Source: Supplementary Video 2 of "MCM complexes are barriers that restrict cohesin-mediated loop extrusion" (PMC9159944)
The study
The authors ask whether MCM, the replicative helicase complex loaded on DNA before replication, affects how cohesin moves along DNA and folds the genome. They use mouse zygotes, human HCT116 cells, simulations and single-molecule imaging of purified proteins.

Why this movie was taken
It is from the single-molecule part, with no cells. One linear DNA of about 21 kb, containing the yeast origin ARS1 about 5.3 kb along, is tethered to a slide at both ends. Yeast MCM (unmodified Mcm3) was loaded with ORC, Cdc6 and Cdt1, then human cohesin (STAG1, SCC1-Halo) was added. A high-salt wash removed free protein and loading factors; imaging was by TIRF at 0.15 M NaCl, without buffer flow. Panels, left to right: DNA (blue, SYTOX Orange, stained after imaging), MCM (magenta, LD655 dye on Mcm6), cohesin (green, Janelia Fluor dye), merge. The clock runs from 0 to 215.28 s; acquisition was about 6 frames per second. No scale bar.

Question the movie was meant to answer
How does cohesin's position on the DNA change over time, relative to the MCM at the origin?

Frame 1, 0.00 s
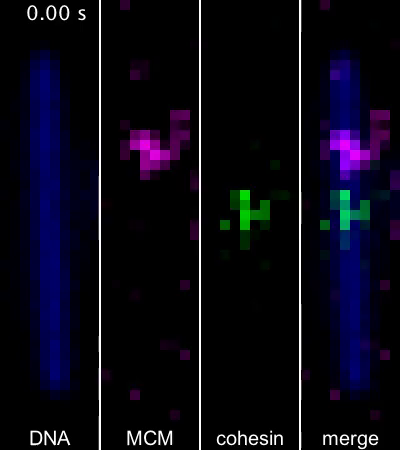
Two ring-shaped complexes share one DNA molecule held at both ends. MCM is loaded at origins by ORC, Cdc6 and Cdt1, typically as a head-to-head double hexamer that encircles the duplex and stays inactive as a helicase until S-phase factors fire it. Cohesin can entrap DNA within its SMC-kleisin ring, and other single-molecule work shows that such cohesin slides by thermal diffusion. Both survived the high-salt wash, so they are probably topologically bound rather than held by weak electrostatic contacts. With no flow pushing it, any cohesin movement should be mostly a random walk. The experiment asks whether a sliding cohesin can get past MCM or is stopped by it.

At the start the two complexes are apart. MCM lies a little over a quarter of the way along the DNA, matching ARS1 at 5.3 of 21 kb and suggesting it was loaded at the origin. Cohesin sits near the middle, on the longer arm, roughly 4 kb from MCM if the DNA is evenly stretched. It therefore has a short stretch leading to MCM and a much longer one leading to the far tether. A single frame cannot show whether cohesin is mobile, and the noisy spots do not reveal how many molecules each contains.

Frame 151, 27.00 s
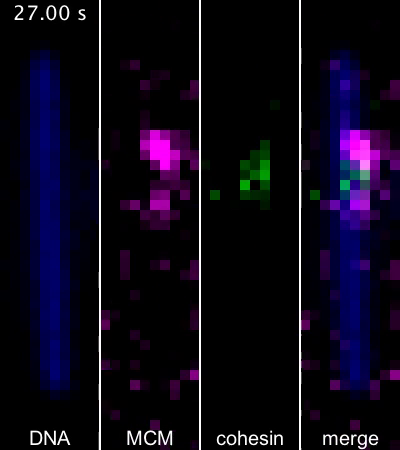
Cohesin is mobile and MCM is not. Cohesin darts away from the origin and is almost at the far tether, about 15 kb from MCM, within 2 s. It then roams the long arm in both directions and works its way back: its signal overlaps MCM at about 16, 19–21 and 25 s, each time followed by a return several kb along the long arm, and by 27 s it partly overlaps the near side of MCM again. Uneven steps in both directions with no flow, about 3 kb (root mean square) per 0.36 s, fit thermal diffusion of a ring that stays on the DNA without gripping one sequence. Steady one-way transport by a motor fits poorly.

MCM holds its place near ARS1 throughout, as expected for a loaded, unfired complex. The weaker MCM-channel patch beyond cohesin at 27 s is probably noise.

Cohesin is never seen on the short arm. Several turn-backs at the same place already suggest a barrier, although a free random walker can also reverse anywhere by chance. Overlap at optical resolution does not establish contact. Cohesin's dimmer, spread-out spot at 27 s could reflect fast movement during the exposure or dye fluctuation.

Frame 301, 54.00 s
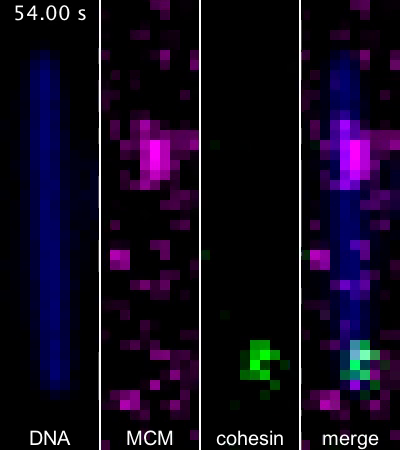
Cohesin revisits MCM several times within a few seconds and leaves on the long arm every time, so none of these encounters ends in a visible crossing. After reaching MCM's near edge at 27 s it overlaps MCM until about 28 s, then again near 30, 33–34 and 35 s, with excursions of about 5–8 kb in between. It then slides roughly 14 kb in 4 s and reaches the far tether at about 39 s. These reversals strengthen the case for thermal diffusion, and the quick departures argue against a stable cohesin-MCM complex.

From 39 to 54 s cohesin stays on the far half of the long arm, but it is not parked there: it ranges between about 7 and 15 kb from MCM and comes up to the tether more than once. The anchored end probably acts as a wall that a DNA-encircling ring cannot slide off, and the continued movement makes lasting surface contact unlikely.

MCM remains at the origin, so the encounters neither pushed nor dislodged it. The extra MCM-channel patch seen at 27 s does not persist, consistent with noise. Repeated turn-backs at one place fit a barrier better than chance, though crossings and returns between frames are not excluded.

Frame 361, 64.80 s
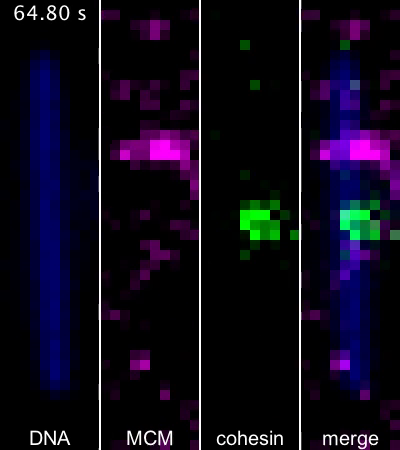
Cohesin returns to MCM from the far tether and again turns back on the side it came from. It first drifts about 3 kb inward, comes back out, and is at the far tether by 59.4 s. From there it crosses the whole long arm, about 15 kb in a little over 3 s, and its signal coincides with MCM at 62.6–63.0 s. It is some 10 kb away by 64.4 s and about 4–5 kb away at 64.8 s, always on the long arm. Its faint, elongated signal midway through the inward crossing probably reflects sliding during the exposure, supporting motion blur over dye loss because brightness then recovers.

Leaving and revisiting the tether without being lost fits an end wall and weakens the idea of lasting surface sticking. MCM still holds the origin.

One more approach without a visible crossing adds to the earlier ones and favours MCM as a barrier, with brief contact rather than capture. A rapid pass-and-return between frames is not excluded.

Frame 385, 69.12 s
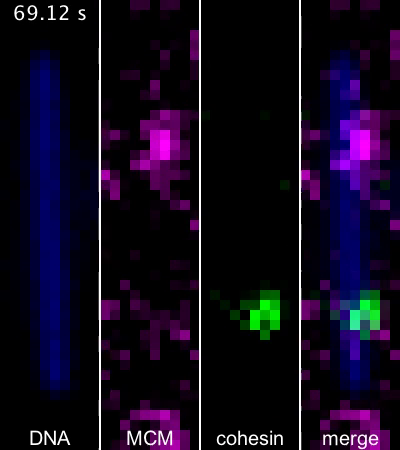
Cohesin comes back to MCM twice in quick succession and again leaves along the long arm. It first swings out to about 8 kb, then slides in to overlap MCM at 66.6 s, slips back by about 4 kb, and returns to lie over MCM from 67.7 to 68.4 s. By 69.1 s it is about 10 kb away, so that escape took under a second.

The short stay followed by a leap still fits diffusion, with at most a weak, short-lived association at MCM; a stable complex would not release so readily. Full overlap is not evidence of passage, because optical resolution cannot place a ring on one side of MCM when their centres coincide, and cohesin is never seen on the short arm.

MCM stays at the origin, neither pushed nor carried off. Further approaches followed by returns strengthen the barrier interpretation, although crossings hidden between frames are not yet excluded.

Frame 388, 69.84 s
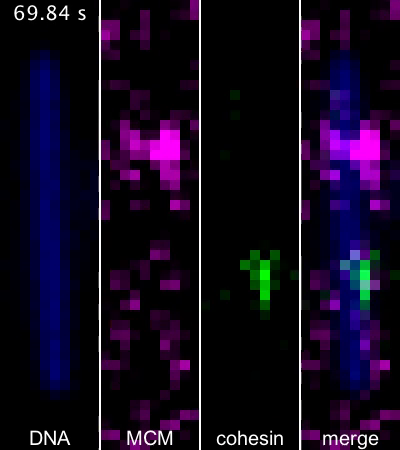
Cohesin reverses direction in open DNA and starts drifting back toward the origin. After its roughly 10 kb leap away from MCM, it moves inward by about 2 kb in 0.7 s, with most of that shift in the first half, and ends up still some 8 kb from MCM on the long arm. It turned well short of the far tether and far from MCM, which fits a thermally driven ring that keeps no memory of its last direction.

The reversal also matters for the barrier question. Cohesin can turn around with no visible obstacle, so any single turn-back at MCM is weak evidence; the case rests on cohesin repeatedly reaching MCM and never appearing on the short arm. Its narrower, stretched signal is probably motion during the exposure or photon noise.

MCM stays at the origin; its changing outline is within its usual flicker. No new encounter occurs here.

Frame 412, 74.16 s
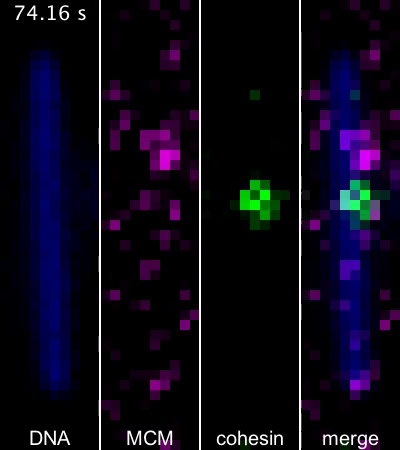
Cohesin keeps wandering on the long arm and visits MCM again, still without appearing on the short arm. The inward drift noted at 69.84 s did not last: cohesin first slips about 3 kb further out by 70.6 s, recovers most of that, then covers roughly 6 kb in 0.7 s to reach MCM's near edge at 72.0 s. It backs off by 2–3 kb, returns to within about 2–3 kb of MCM at 73.1–73.4 s, overlaps MCM at 73.8 s, and is about 3 kb away again at 74.2 s.

Large and small steps in both directions fit diffusion. At 72.0 s the signals overlap only at their edges, which may be a near miss. At 73.8 s they merge, but cohesin's centre still lies about 1 kb to the long-arm side of MCM. This visit lasts only one 0.36 s time point and is followed by retreat along the long arm, as expected for a barrier without stable capture.

MCM holds the origin; its dimming at the end is within its earlier flicker, so it gives no evidence of unloading.

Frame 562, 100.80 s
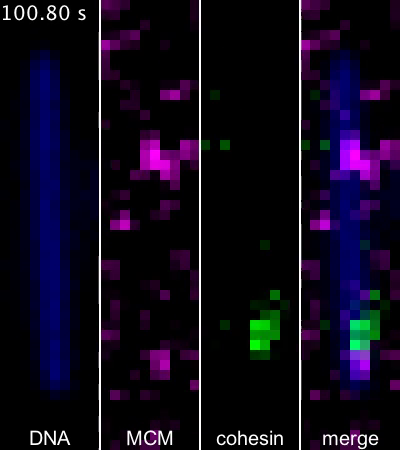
Cohesin sweeps the whole long arm several times and repeatedly returns to MCM, always leaving toward the far tether. It nears the tether at about 76 and 80 s, touches MCM's edge at 81.7 s, swings out to about 10 kb, and lies over MCM from 86.0 to 87.5 s. It is back at the tether by 93.6 s, then crosses almost 15 kb in about 0.7 s and overlaps MCM at 94.3–95.4, 96.5 and 97.9 s. By 100.8 s it is about 12 kb out.

A ring free to roam the entire molecule should spend roughly a quarter of its time on the short arm, yet cohesin is never seen there. With cohesin crossing the accessible arm so often, that absence now argues more strongly for an MCM barrier than any single turn-back. A brief crossing and return between frames could still be hidden.

The rapid departures again fit contact without stable capture. MCM's signal drops by about half near 86 s and stays lower, so this is lasting dye loss rather than flicker, probably bleaching of some of its dyes. Loss of part of the MCM cannot be excluded, but what remains stays at the origin and cohesin still turns back there.

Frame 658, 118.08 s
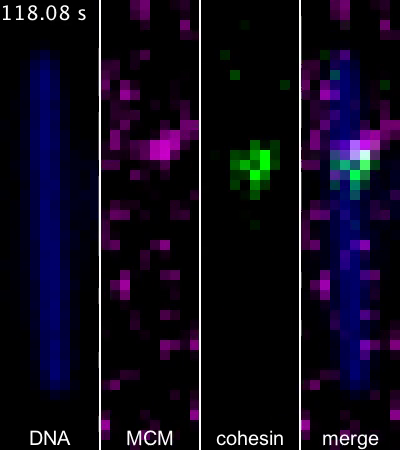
Cohesin spends most of this interval on the far part of the long arm, then returns to MCM. Until about 116 s it stays more than 9 kb from MCM and repeatedly comes up to the far tether; it drifts some 4–5 kb inward by 112.3 s and slips back out. It then covers about 15 kb in roughly 2 s, overlapping MCM at 117.7–118.1 s with its centre within about 1 kb on the long-arm side; direct contact is unresolved. Its long, faint tail at 109.4 s probably records sliding during the exposure.

Such a long stay in one region shows that successive positions are not independent, so these seconds add little to the case from the empty short arm. The movement never stops, so the stay fits chance wandering beside a reflecting end better than sticking to the surface.

MCM's signal disappears at 109.4 s and returns at the origin by 112.3 s. With free MCM and loading factors washed away, dye blinking or noise is likelier than unloading and reloading.

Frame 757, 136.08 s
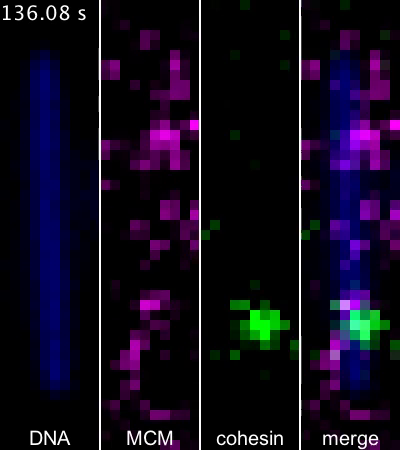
Cohesin makes several more visits to MCM, again without appearing on the short arm. It moves out to about 10 kb by 119.9 s, returns to overlap MCM at 124.2 and 125.3 s, swings out 6–7 kb, overlaps again at 128.2–128.5 and 130.3–130.7 s, and then slides out to 11–12 kb. Rapid release after each visit continues to argue against stable capture.

At these visits cohesin's centre comes within 0.2–0.7 kb of MCM's centre and goes no further. That recurrence fits a fixed inner limit at MCM itself. Two touching rings should be only tens of nanometres apart, so the small offsets are within what sliding during the exposure, noise or channel misalignment would give, and cannot by themselves show contact.

MCM fades at 127.1 s while a weak patch coincides with cohesin. MCM is not being carried: its origin signal is back by 130.3 s, so flicker and noise are likelier.

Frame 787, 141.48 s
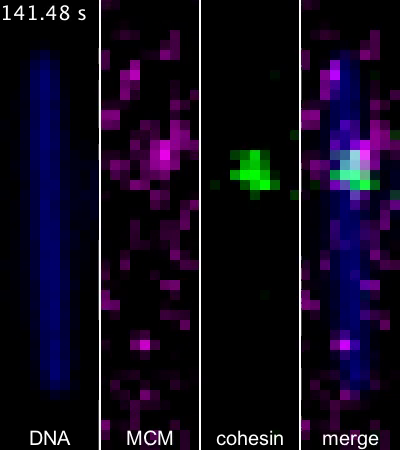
Cohesin works its way back to MCM in uneven steps and again stays on the long arm. It slides 4–5 kb inward in 0.7 s, pauses near 6 kb, then reaches MCM's near edge at 138.2 s, about 1 kb from its centre. It bounces out to about 6 kb by 139.0 s, drifts back, and its signal lies over MCM from 140.8 to 141.5 s.

Cohesin's stretched, patchy signal at 137.9 s suggests it was sliding during the exposure, and the positions around it, about 4, 6 and 1 kb from MCM within 0.7 s, show the same fast back-and-forth. The brief pauses need no hold on the DNA, since small steps in a random walk can cancel.

The touch at 138.2 s followed by retreat along the long arm adds one more turn-back at the same inner limit. At 141.5 s cohesin's centre lies about 1 kb to the long-arm side of MCM, but contact is unresolved. MCM looks weak at 136.8 s and recovers at the origin, again resembling flicker rather than unloading. Whether cohesin turns back this time is not yet known.

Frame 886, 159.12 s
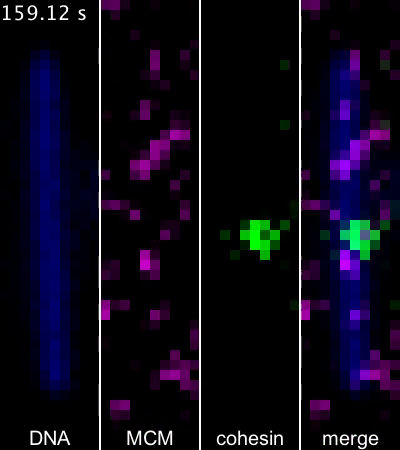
Cohesin first stays beside MCM longer than at any earlier visit, then withdraws and comes back to it twice more. Its signal remains over MCM until 143.6 s, close to 3 s in all, before it slides out to about 12 kb by 146.2 s. It overlaps MCM again at 148.3 s, swings out to about 10 kb at 150.1 s, and overlaps once more at 151.2 s. From 152 s to 159.1 s it wanders between about 2 and 7 kb from MCM, always on the long arm.

The stay near MCM may be a weak, passing hold, or chance small steps next to a wall; the ready release rules out stable capture either way. The later stretch closer to MCM is not a parked molecule: steps average about 2 kb (root mean square) per 0.36 s, only somewhat smaller than elsewhere, so no change in mobility needs to be invoked.

Three more turn-backs at MCM with no sighting on the short arm add to the case for a barrier. MCM remains at the origin through 156.2 s; its weaker, streaky signal at 159.1 s resembles earlier flicker.

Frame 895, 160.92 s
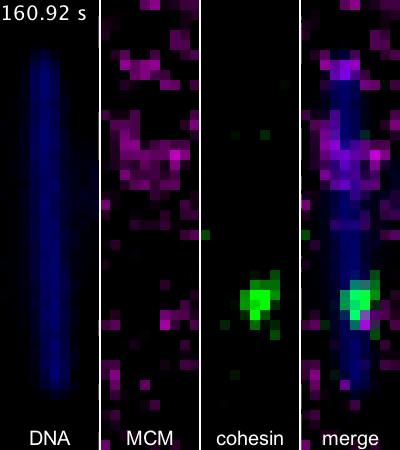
Cohesin leaves the part of the long arm nearer MCM, wandering back and forth before moving outward. It slips about 1.5 kb away from MCM, returns 2–3 kb inward by 159.8 s, drifts out again by about 2 kb over 0.7 s, then jumps roughly 3 kb in the last 0.4 s, ending some 9–10 kb from the origin. Typical steps of about 2 kb per 0.36 s, if they accumulate randomly, would spread it over several kb in 4–5 s, in line with its arm-crossing excursions.

This step size is much the same as in the preceding seconds, so a single mobility accounts both for the spell nearer MCM and for this departure. Cohesin's stretched signal at 160.2 s probably records sliding within one exposure.

Cohesin comes no closer to MCM than about 4 kb, so the barrier is not tested here. MCM's origin signal strengthens at 160.2 s, again supporting flicker over unloading.

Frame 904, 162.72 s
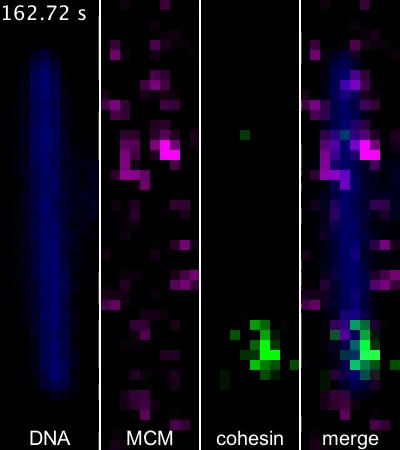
Cohesin slides out to the far tether, turns back there and stays on the DNA. It moves about 3–4 kb outward in 0.4 s, returns roughly 2 kb, shows almost no net change over the next 0.4 s, then moves about 3 kb out again, so that at 162.4 s its centre lies within about 1 kb of the DNA end. By 162.7 s it has come back some 2 kb, to about 12 kb from MCM.

Reversals both short of the end and at it fit a freely diffusing ring. The quick departure from the anchored end supports a reflecting wall over lasting surface sticking, and gives a useful comparison: cohesin's fast release at MCM resembles its release from a passive end, so no attraction to MCM is needed. One turn-back here could still be chance.

MCM stays at the origin with its usual flicker. Weak MCM-channel pixels coincide with cohesin at times but do not persist, so they are probably noise. The barrier is not tested here.

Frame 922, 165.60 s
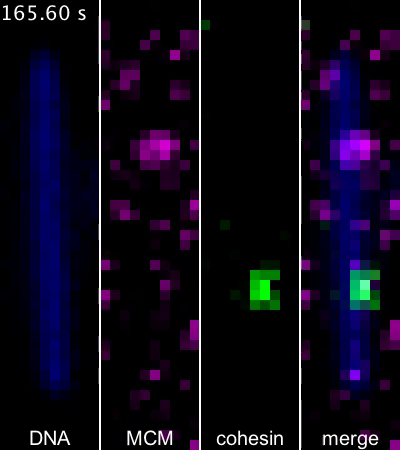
Cohesin slides quickly in both directions along the long arm, turning back about 4–5 kb short of MCM. It covers roughly 7 kb inward in under 0.4 s, barely moves over the next 0.4 s, drifts 3–4 kb outward and returns about 3 kb. It then slides some 5 kb out in 0.4 s and ends about 9 kb from the origin. Its stretched, broken signal at 165.2 s probably records sliding during the exposure.

A mix of negligible and large steps without lasting direction fits thermal diffusion. Two long slides dominate this interval while the other steps are mostly 1–3 kb, which a random walk produces without any change in mobility. At this mobility cohesin should explore all accessible DNA within several seconds, so the continuing empty short arm favours a barrier.

MCM is not contacted and stays at the origin. A brief MCM-channel patch overlapping cohesin at 164.9 s spreads off the DNA and vanishes, so noise is likelier than MCM being carried.

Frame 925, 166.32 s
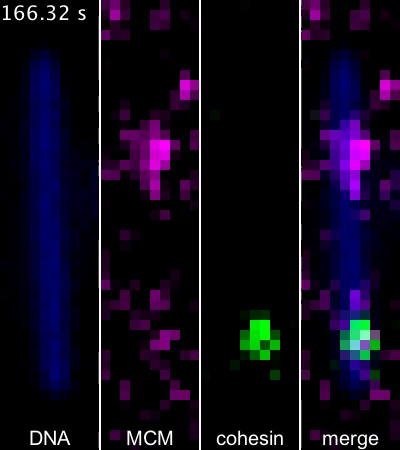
Cohesin pauses and then slides further from the origin, still on the long arm. Its position barely changes over the first 0.36 s, about 9 kb from MCM, then shifts roughly 3 kb outward in the next 0.36 s. That leaves it some 12 kb from MCM and 3–4 kb short of the far tether. Diffusion produces such a pairing without any change in mobility, because many small back-and-forth steps can cancel in one interval and add up in the next. Cohesin's fairly compact signal fits little net sliding during each exposure, although a momentary hold on the DNA cannot be excluded for the first interval.

The outward step is an ordinary size for this cohesin. It meets neither MCM nor the tether, so the barrier is not tested here.

MCM dims and then brightens at the origin. Its signal also stretches toward the long arm, but the brightest part stays in place, so noise is likelier than sliding.

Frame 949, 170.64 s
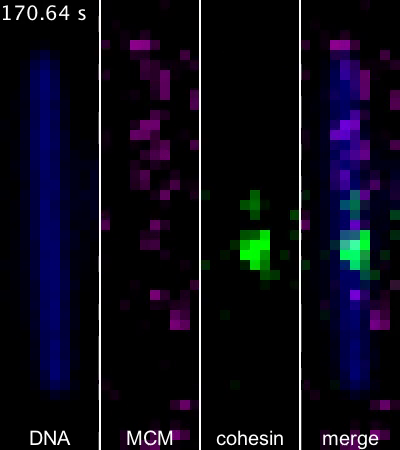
Cohesin hovers near the far tether, then slides back to the middle of the DNA without reaching MCM. It first moves about 1 kb inward, then 4 kb outward, and stays within about 2 kb of the anchored end from 167.4 to 168.1 s. It then drifts 3–4 kb inward, slips back about 3 kb, and covers roughly 6 kb toward MCM in the last 0.7 s, ending about 6 kb away on the long arm. A faint patch some 3 kb nearer MCM may record sliding during that exposure, or noise.

Small and large steps together fit diffusion without a stable hold at the tether. They average about 2 kb (root mean square) per 0.36 s, and the wall may shorten some of them. Cohesin should therefore explore its accessible DNA within several seconds.

MCM nearly fades at 168.5 s and recovers at the origin by 169.2 s, supporting flicker. It is weak again at the end, which alone does not show unloading or bleaching.

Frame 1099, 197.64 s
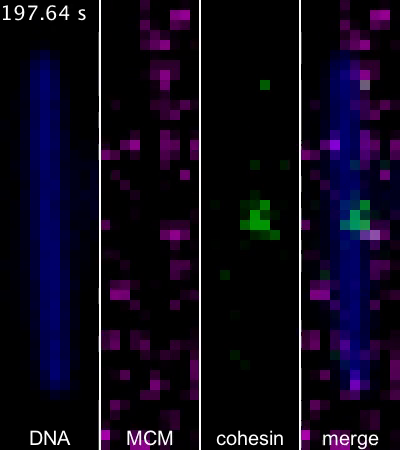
Cohesin keeps shuttling along the whole long arm and reaches MCM several more times, leaving on the same side. It overlaps MCM at 175.7 s and again around 177.1–178.2 s, then slides out from about 3 kb to 13 kb in 1 s. From 183 to 192 s it stays mostly near the far tether, coming up to the anchored end several times. It then crosses back and touches or overlaps MCM at 193.7, 195.1 and 196.2 s, ending about 4–5 kb away at 197.6 s.

Returning from the very end supports a reflecting wall again. Cohesin is dimmer from about 173 s on, wherever it lies on the DNA, so this is more likely dye or illumination loss than an effect of its position.

MCM's signal falls again at about 178 s, to less than half, and is hard to pick out in single frames, but summed over this stretch it still sits at the origin. Stepwise loss fits bleaching of individual dyes, though loss of part of the MCM cannot be excluded. Cohesin's turn-backs at 193.7, 195.1 and 196.2 s show that the block outlasts this drop.

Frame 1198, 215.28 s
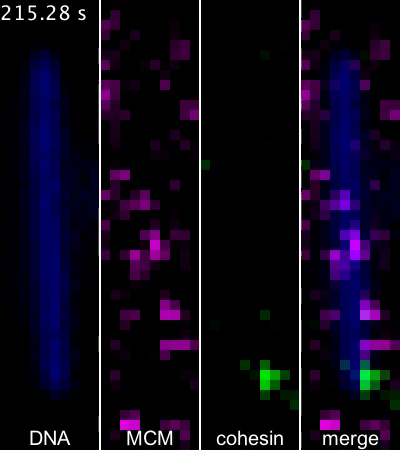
Cohesin makes its last visits to MCM and then returns to the far tether, ending the movie still on the long arm. It overlaps MCM at 198.7 and 200.2 s, slides out to about 14 kb by 201.6 s, and comes straight back to hover at MCM from 203.0 to 204.8 s. It is about 10 kb out at 206.6 s, moves in once to about 6 kb at 209.5 s, and then wanders near the far tether. These reversals again fit diffusion of a ring that remains on the DNA for the full 215 s.

MCM's faint remaining signal at the origin vanishes at about 204.5 s, while cohesin is there. Bleaching of the last dye is likeliest; MCM removal cannot be excluded. Cohesin turns back once more at 204.8 s but never again comes within about 3 kb, so the block is hardly tested after the signal is gone. The mid-DNA patches at the end resemble background and do not show sliding.

Across the movie, cohesin visits MCM roughly 25 times and is never seen on the short arm, while MCM stays in place as long as it is detectable. A barrier that does not stably capture cohesin is the best reading, though this is one DNA and crossings between frames remain possible. Passive sliding alone does not show that MCM blocks loop extrusion.

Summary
Cohesin slides along a DNA molecule already occupied by MCM at its origin. With free protein and loading factors washed away and no flow, its uneven steps in both directions, about 2.6 kb (root mean square) per 0.36 s, fit thermal diffusion of a ring that encloses DNA. It starts about 4 kb from MCM, on the longer arm, and covers that whole arm again and again; one crossing takes it from the far tether to MCM, almost 15 kb, in about 0.7 s near 94 s. It visits MCM roughly 25 times, in clusters at about 16–35, 63–74, 82–98, 118–131, 138–151, 176–178 and 194–205 s, and leaves along the long arm each time. Most visits last under about 1 s; the longest, from 140.8 to 143.6 s, lasts about 3 s. It also turns back at the far tether many times without being lost. MCM stays at ARS1 while its signal drops in steps, clearly near 86 and 178 s, and vanishes at about 204.5 s. Cohesin ends near the far tether, never having been seen on the short arm.

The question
Cohesin's position changes continually, but only between the far tether and MCM. The inner edge of its range coincides with MCM's centre to within a few hundred base pairs, so MCM very probably acts as a barrier to passive sliding. The best evidence is the repeated approach and return, for example at 20.9, 29.9, 63.0, 68.4, 94.3, 130.7, 148.3 and 195.1 s, with frames such as 69.84, 136.08 and 165.60 s showing cohesin out on the long arm while MCM holds the origin. The companion movies supply the control: at the same salt without MCM, cohesin covers the entire DNA. On another DNA with MCM it gets past occasionally, so the barrier is not absolute. Contact is below optical resolution, crossings between frames are possible, and the block is hardly tested after MCM's signal is gone. How often MCM blocks needs many molecules, and loop extrusion is not tested.

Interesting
1. Cohesin leaves MCM quickly and shows no clear accumulation beside it, although it once stays about 3 s. MCM may block it without binding it stably. I am fairly confident of the release, unsure of the mechanism: steric size or a weak contact. Human cohesin passes obstacles smaller than about 11 nm but not ones larger than about 21 nm (PMC5167347). Compare dwell times at MCM, at the tether and at inert obstacles of graded size, and with altered Mcm3.

2. MCM's signal is lost in steps near 86, 178 and 204.5 s, each close in time to a cohesin visit, with a smaller drop near 32 s when cohesin is away. Bleaching with chance timing is likeliest, because cohesin is often at MCM; collisions that remove part of the MCM are possible. More than two steps could also mean more than one double hexamer, or more than one dye per Mcm6. Confidence is low. Compare step times on DNAs with and without cohesin, and count steps in raw intensities.

3. Cohesin keeps turning back at the origin after the 86 and 178 s drops. MCM may remain as a partly bleached but intact block. Confidence is moderate up to about 205 s and low after it, because cohesin does not return to the origin. Re-image MCM with a second label, or remove it and see whether cohesin enters the short arm.

